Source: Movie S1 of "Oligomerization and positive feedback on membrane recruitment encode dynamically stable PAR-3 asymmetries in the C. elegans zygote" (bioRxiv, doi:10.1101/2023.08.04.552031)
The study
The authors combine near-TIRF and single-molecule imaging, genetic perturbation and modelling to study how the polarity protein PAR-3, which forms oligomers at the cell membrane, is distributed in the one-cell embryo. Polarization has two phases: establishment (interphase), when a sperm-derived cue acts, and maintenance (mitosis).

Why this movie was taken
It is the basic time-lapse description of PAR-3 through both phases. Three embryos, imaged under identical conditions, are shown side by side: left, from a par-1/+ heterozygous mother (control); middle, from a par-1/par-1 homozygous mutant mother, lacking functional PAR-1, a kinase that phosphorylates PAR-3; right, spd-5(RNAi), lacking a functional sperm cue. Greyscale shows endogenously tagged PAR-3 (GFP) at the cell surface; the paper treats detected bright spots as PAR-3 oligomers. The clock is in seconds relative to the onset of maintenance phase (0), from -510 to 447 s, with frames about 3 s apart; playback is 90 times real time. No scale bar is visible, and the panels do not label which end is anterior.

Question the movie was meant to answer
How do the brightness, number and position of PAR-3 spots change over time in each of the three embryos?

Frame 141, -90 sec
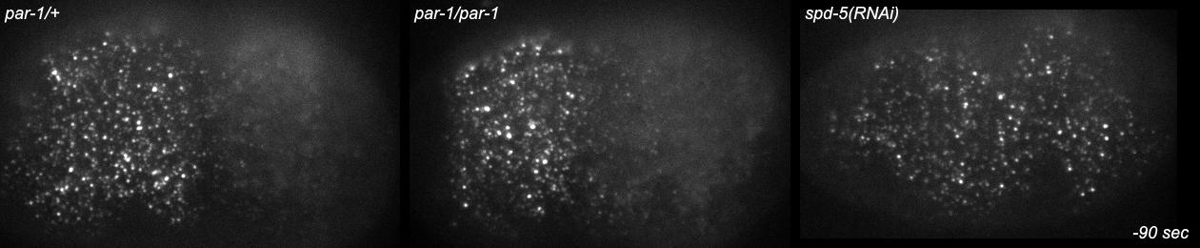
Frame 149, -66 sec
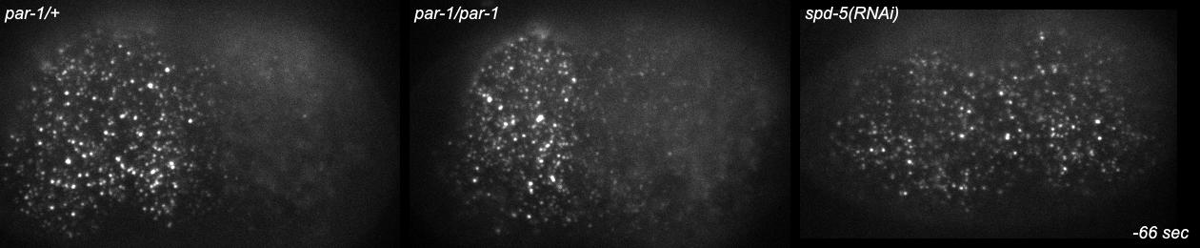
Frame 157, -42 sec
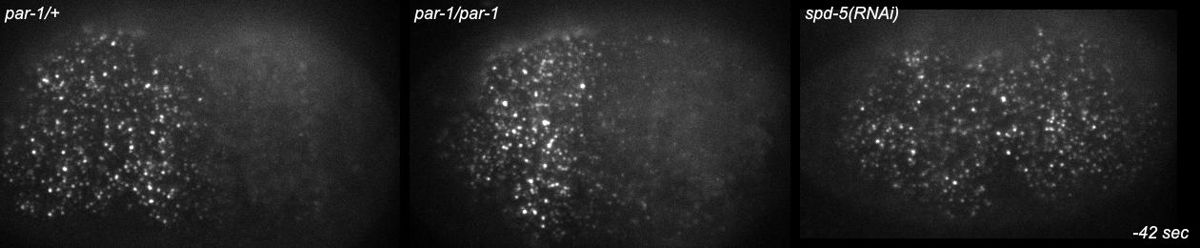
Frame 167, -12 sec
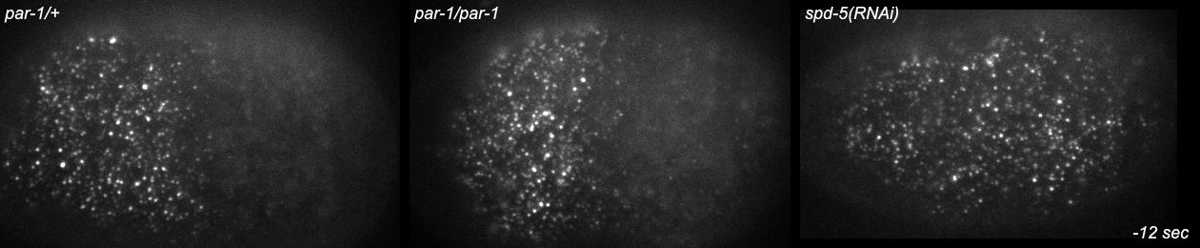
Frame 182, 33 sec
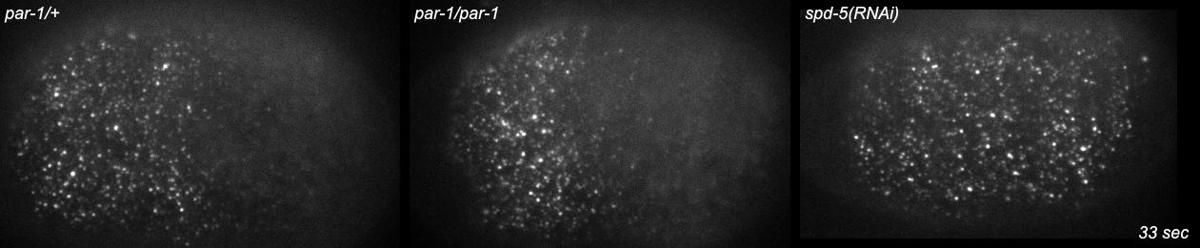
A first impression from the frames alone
A large PAR-3 oligomer that kept its identity for about 100 s seems to give way to several dim spots within about 20 s of maintenance onset. Seen: one very bright spot can be matched through the sampled frames from about -111 s to -12 s with little net displacement, next to a recognisable companion. At 9 s the companion is dimmer and has shifted. The matching site of the large spot then holds about three small dim spots in place of one bright one. By 33 to 36 s a single spot is again visible near there. Inference: mitotic entry may break a large assembly into pieces, or release a cluster of bound neighbours, and not only strip single subunits evenly. Dispersal into pieces and subunit loss predict different oligomer size distributions. The match across the 21 s gap is tentative, because other small spots may have moved in.

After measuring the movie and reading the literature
A bright PAR-3 spot resolves into two
One very bright PAR-3 spot in the control embryo, itself assembled from several spots two minutes earlier, separates into two neighbours around mitotic entry, but bright spots split at about the same rate before that moment, so a mitotic cause is not shown.

PAR-3 spots brighten as flow gathers them into the anterior cap, then dim as the zygote enters mitosis. The first reader asked whether one very bright control spot breaks into pieces at that switch, which might mean that assemblies fragment instead of shedding subunits.

The limits come first. The display is clipped, frames are 3 s apart and this is one spot in one embryo. Whether its parts were bonded, and what separated them, cannot be tested here.

What is seen is a real separation. The spot is linked frame by frame from 131. It is single at 0 s, double at 3 s, and two spots about 5 px apart by 9 s. The pieces are not dim at first: both clip at 6 s. The third 'fragment' is visible to the left while the bright spot is still whole, and moves in. Summed signal falls only later and is partly back at 24 s.

The spot was also assembled in view. Two to four neighbouring peaks draw together between frames 127 and 136. It was later elongated, round, and elongated again, although many bright spots look as elongated, so that alone does not prove a pair.

Is mitotic entry responsible? I counted isolated bright spots that became two, and, running the movie backwards, pairs that became one. Counting each event once, the control has 48 splits in 1124 observations before onset and 12 in 226 around it. That rate is towards the high end, matched by only 2 of 50 earlier windows, but is not significant at any of five settings. In par-1/par-1, splits do not rise (41/736 to 8/144). In par-1/par-1 and spd-5(RNAi) it is merges that reach their highest rate at onset. Splits and merges are equal in the S6 control (11/284, 11/275), but not in every RNAi panel. Smooth cortical shear is too weak to explain the gap.

The paper's plots also weigh against widespread visible breakage: mean size falls while oligomer density stays nearly flat, and a model without fragmentation reproduces the par-1 mutant decline roughly. Small fragments below detection would escape this argument.

Dispersal of PAR-3 clusters at mitosis is already known and attributed to PLK-1 (PMC7859328). I found no description of spots splitting or merging in the source paper. What is left is a description of one spot forming and parting, most simply as neighbours that met and separated at about the background rate. A modest rise in splitting in the control is not excluded; unclipped fast imaging with subunit counting would settle it.

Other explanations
1. Mitotic entry breaks large assemblies. For: timing of one event; weak control excess (12/226 vs 48/1124; 2 of 50 windows as high). Against: par-1/par-1 shows no rise in splits (8/144 vs 41/736) while its merges rise (14/149 vs 42/722, above all 50 windows); spd-5(RNAi) splits rise less (12/226 vs 22/602, 8 of 50 windows as high) than merges (16/238 vs 20/616, above all 50 windows). Mean size falls with nearly flat oligomer density (Figs 2F,G; S1B,C), and a simulation without fragmentation declines slightly faster than the data (Fig. 4I). About 8%.
2. Multi-subunit pieces truly bind and release at all stages. For: convergence, long co-travel, parting. Against: no evidence of bonding; overlap explains it. About 18%.
3. Dimming, defocus or unrelated arrivals. Against for the two main pieces: continuous series, cap signal steady at 167-175 (4.51-4.68). True for the third spot; it may explain the later dimming. About 4%.

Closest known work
PMC7859328 (opened, passages; nearest): PLK-1 phosphorylates PAR-3 and disperses PAR-3 clusters as the zygote enters mitosis. Same: cluster dispersal at this time. Differs: no single spot is followed in the passages read. Left as new: only the frame-by-frame description of one spot forming and parting, with background split and merge counts.
PMC5563072 (opened, passages): PAR clusters carried by cortical flow. Differs: no splitting in passages read.
PMC10238861 (opened, passages): tracks single PAR-3 clusters; slow diffusion, advection independent of size. Differs: no split or merge counts in passages read.
PMC7211019 (abstract only): cell-cycle-dependent Par condensates in fly neuroblasts.
PMC11383301: the source preprint.

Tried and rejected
Repeated frames: none. Focus or brightness as cause of the split: cap signal steady. Smooth shear: too weak. Three fragments: third spot is independent. Multi-Gaussian fits of the clipped spot before 171 overfit and are not used.
Nominal hits that were not robust: spd-5(RNAi) splits at 3 s step, 16/226 vs 20/602, p=0.02, absent at 6 and 9 s; par-1/par-1 merges exceed splits at onset, p=0.01 and 0.03 at two settings (15 panel-setting combinations, uncorrected).
Unbalanced panels against a simple split=merge picture (6 step-2 examples, no test done): S6 cdc-42 early 10/196 split vs 19/182 merge; S6 par-6 late 10/312 vs 3/266; S7 par-6;mrck-1 early 5/156 vs 13/144; S7 cdc-42 late 11/221 vs 5/218. S6 par-6;mrck-1 had almost no events (1/98 vs 0/98 at step 1).
S3 (nmy-2 RNAi): 18/3064 splits, 20/3041 merges over 2 frames, lower than S1, but tag, density, scale and interval differ; no myosin effect concluded. S6/S7 frame interval not verified.

